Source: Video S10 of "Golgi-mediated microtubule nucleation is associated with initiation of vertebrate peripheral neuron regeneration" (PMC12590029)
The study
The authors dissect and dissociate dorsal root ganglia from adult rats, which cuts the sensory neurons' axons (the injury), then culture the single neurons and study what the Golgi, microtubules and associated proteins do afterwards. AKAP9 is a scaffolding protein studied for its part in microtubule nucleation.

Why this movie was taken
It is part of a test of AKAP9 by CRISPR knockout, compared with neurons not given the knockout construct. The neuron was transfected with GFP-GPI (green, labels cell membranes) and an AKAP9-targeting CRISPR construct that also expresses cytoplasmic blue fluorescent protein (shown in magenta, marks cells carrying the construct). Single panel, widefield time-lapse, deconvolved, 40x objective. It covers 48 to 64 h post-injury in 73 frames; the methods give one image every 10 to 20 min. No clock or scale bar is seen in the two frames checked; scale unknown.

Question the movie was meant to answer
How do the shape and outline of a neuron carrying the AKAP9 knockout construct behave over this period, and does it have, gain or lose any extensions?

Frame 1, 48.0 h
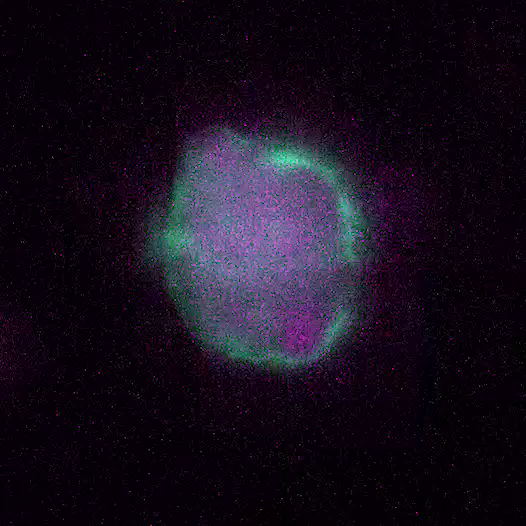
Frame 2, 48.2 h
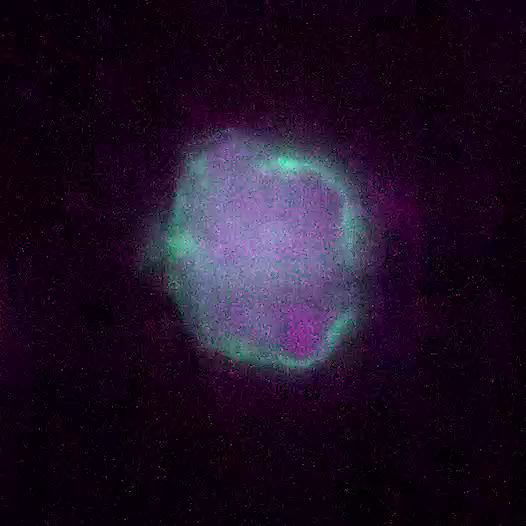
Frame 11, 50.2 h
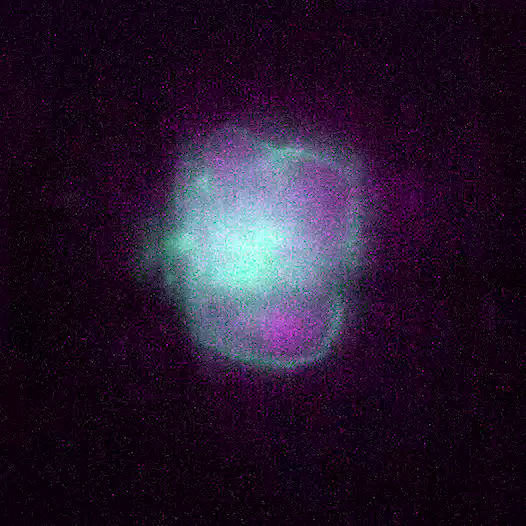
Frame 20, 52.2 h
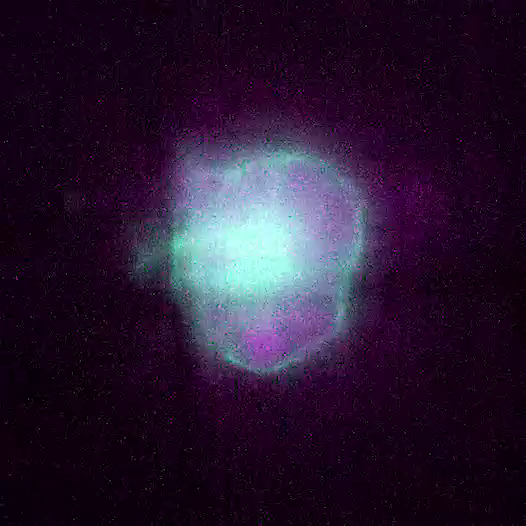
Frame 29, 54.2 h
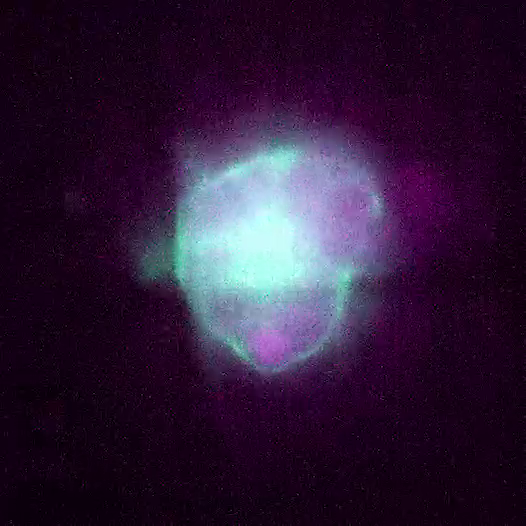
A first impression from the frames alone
The edge body seems to drift slowly one way, then snap back, about twice; the snaps fall near the start and the release of the lobe. Seen by eye on the sheets: the body creeps toward the spur side from 48 to 52.4 h and moves back by about 53.3 h. It drifts again, with jitter, to 58.4 h, returns by about 59.3 h, then drifts once more. The soma's pointed end travels with it. The excursion is roughly a tenth to a quarter of the soma's width. The notes record single slides but not this sawtooth. The first return comes just before the lobe swells (from 53.3 h), and the second overlaps the opening of the collar (after 59.1 h). Inference: cortical tension may build slowly and release abruptly, with cortex and contents turning together, as a relaxation oscillator would. Two returns are too few to claim a period.

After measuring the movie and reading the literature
A blob at one cell's edge creeps, slips
In one rounded nerve cell that carried an AKAP9 knockout construct, a small pocket rich in cytoplasmic dye crept along the edge and slipped back three times, twice as a clearly local movement, but only the last slip stands out from chance, so this is not evidence for an oscillator.

Some needed tests are missing. The film has no actin, myosin or tension marker, the control neurons have no clear BFP, and I did not track single pockets in the other knockout film. Cause, and any role for AKAP9, are therefore untested. What follows concerns one cell.

This neuron stays rounded with a short spur. At its lower edge sits a pocket rich in cytoplasmic BFP and poor in GFP-labelled membrane. It creeps about 43 px toward the spur side by 52.4 h, returns 35 px within 0.9 h, falls, makes a 20 px return by 55.1 h, creeps to 58.4 h and then slips back 51 px in three frames. The reader counted two returns; there are three. Overlays show one object throughout, and a background speck does not follow it.

The sawtooth is weak. One of three returns is rare in shuffled steps (p = 0.001, window chosen after the event). Without it the asymmetry goes (p = 0.16), two falls are as fast as the rule used for rises, and longer-lag variance looks like a shuffled walk.

The mechanism is not supported. In two of three returns the pocket's window shifts 24 and 38 px while seven other windows shift no more than 6 px sideways, although spur and lower-right windows move up to 12 px vertically and the control shift was run only in the pocket's window. In the one return with a second trackable body, the pocket swings 31 degrees and the other 2. Against my reading, the two bodies turn the same way, by 14-22 degrees, in both slow drifts that can be tested, so some shared turning during creep remains possible. The pointed outline follows the pocket only in part: early on, and at the 58.4 h extreme, it does not.

The last slip ends at 59.1 h; the rim at the collar springs out between 59.3 and 60.0 h. Release of the collar does not cause it, and the reverse is unproven.

The simplest reading is a bleb-like pocket sliding under the membrane. The other knockout cell also has mobile patches at its rim, with only a weak directional bias: 15 forward, 6 backward and 2 zero among 23 selected frame pairs.

The paper reports failed axon initiation in 34/36 cells; Figure 5C and Fig S4 show stills and no such motion is described. The nearest paper opened reports blebbing after microtubule loss in T cells. What is left as new is one slow creep-and-slip record. One-minute imaging with an actin marker, and BFP in control neurons, would decide it.

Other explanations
1. Relaxation oscillator with cortex and contents turning together: about 7%. For: 3 returns; p = 0.001 for the largest rise; both BFP bodies turn the same way in 2 of 2 testable drifts. Against: no shared turn in the 1 testable return; local shift in 2 of 3 returns; skew depends on the third event and there is no period. Tension was not measured.
2. Bounded random motion plus one large slip: about 50% as a description of timing; compatible with the best explanation. For: variance ratios and weak autocorrelation. Against: the 51 px rise is rare in shuffles, uncorrected for choice of window.
3. Coupling to the lobe and collar: about 20%. For: the last return (58.4-59.1 h) comes just before the lower-right rim springs outward (between 59.3 and 60.0 h; it creeps by a few px earlier). Against: the slip ends first; step correlations with the lower-right edge are 0.11-0.23; the overhang measure is noisy. The first return against lobe swelling was not tested statistically.
4. Stage drift, focus or codec artefact: about 5%. For: key frames 21, 31 and 51 fall at or inside returns, and the last 21 px step lands on frame 51; focus was not measured. Against: the first two steps of that return (about 17 and 13 px) are on ordinary frames and are seen by eye; the speck and most neighbours stay put.
5. A different object tracked before and after: under 5%. Against: overlays follow one pocket through returns 1, 2 and 3.

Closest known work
Nearest opened: PMC2808253 (passages): nocodazole-treated T cells bleb and lose polarity through RhoA/ROCK. Same: disturbed microtubules and bleb-like edges. Differs: drug, migrating T cells. Its reference list names Bornens 1989 and Paluch 2005 on cortical oscillation; titles seen only, not read.
PMC13538037 (opened, passages): soma-started actin waves drive neurite oscillation in cortical neurons. Differs: waves enter neurites; no edge pocket.
PMC10778383 (opened, passages): vimentin distribution controls blebbing in HT1080 cells. Differs: no slow edge travel in the passages.
PMC8982894 (abstract only): periodic contraction waves travel round mouse blastomeres. Differs: oscillatory waves in embryos.
PMC12590029 (source, opened): not mentioned.
Left as new: only an hours-long creep and under-one-hour slip of one pocket in one sensory neuron.

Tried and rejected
Whole-cell turning: rejected for the last return (second body) and disfavoured in return 1 (window matching); not rejected for the slow drifts, where two bodies turn the same way. Stage drift: speck does not follow. Registration to fixed edges: detected lines too noisy to use. Cell centroid and spur: level correlations with the pocket of -0.49 and 0.42 but step correlations of -0.02 and -0.13, so treated as slow trends. Lobe coupling: weak step correlations. Oscillator: no support from variance ratios or autocorrelation. In the other knockout film, pairs with correlation of 0.55 or less, and all before about 33 h, were left out. Searches for circus-movement blebs and sensory-neuron soma motion gave nothing close.

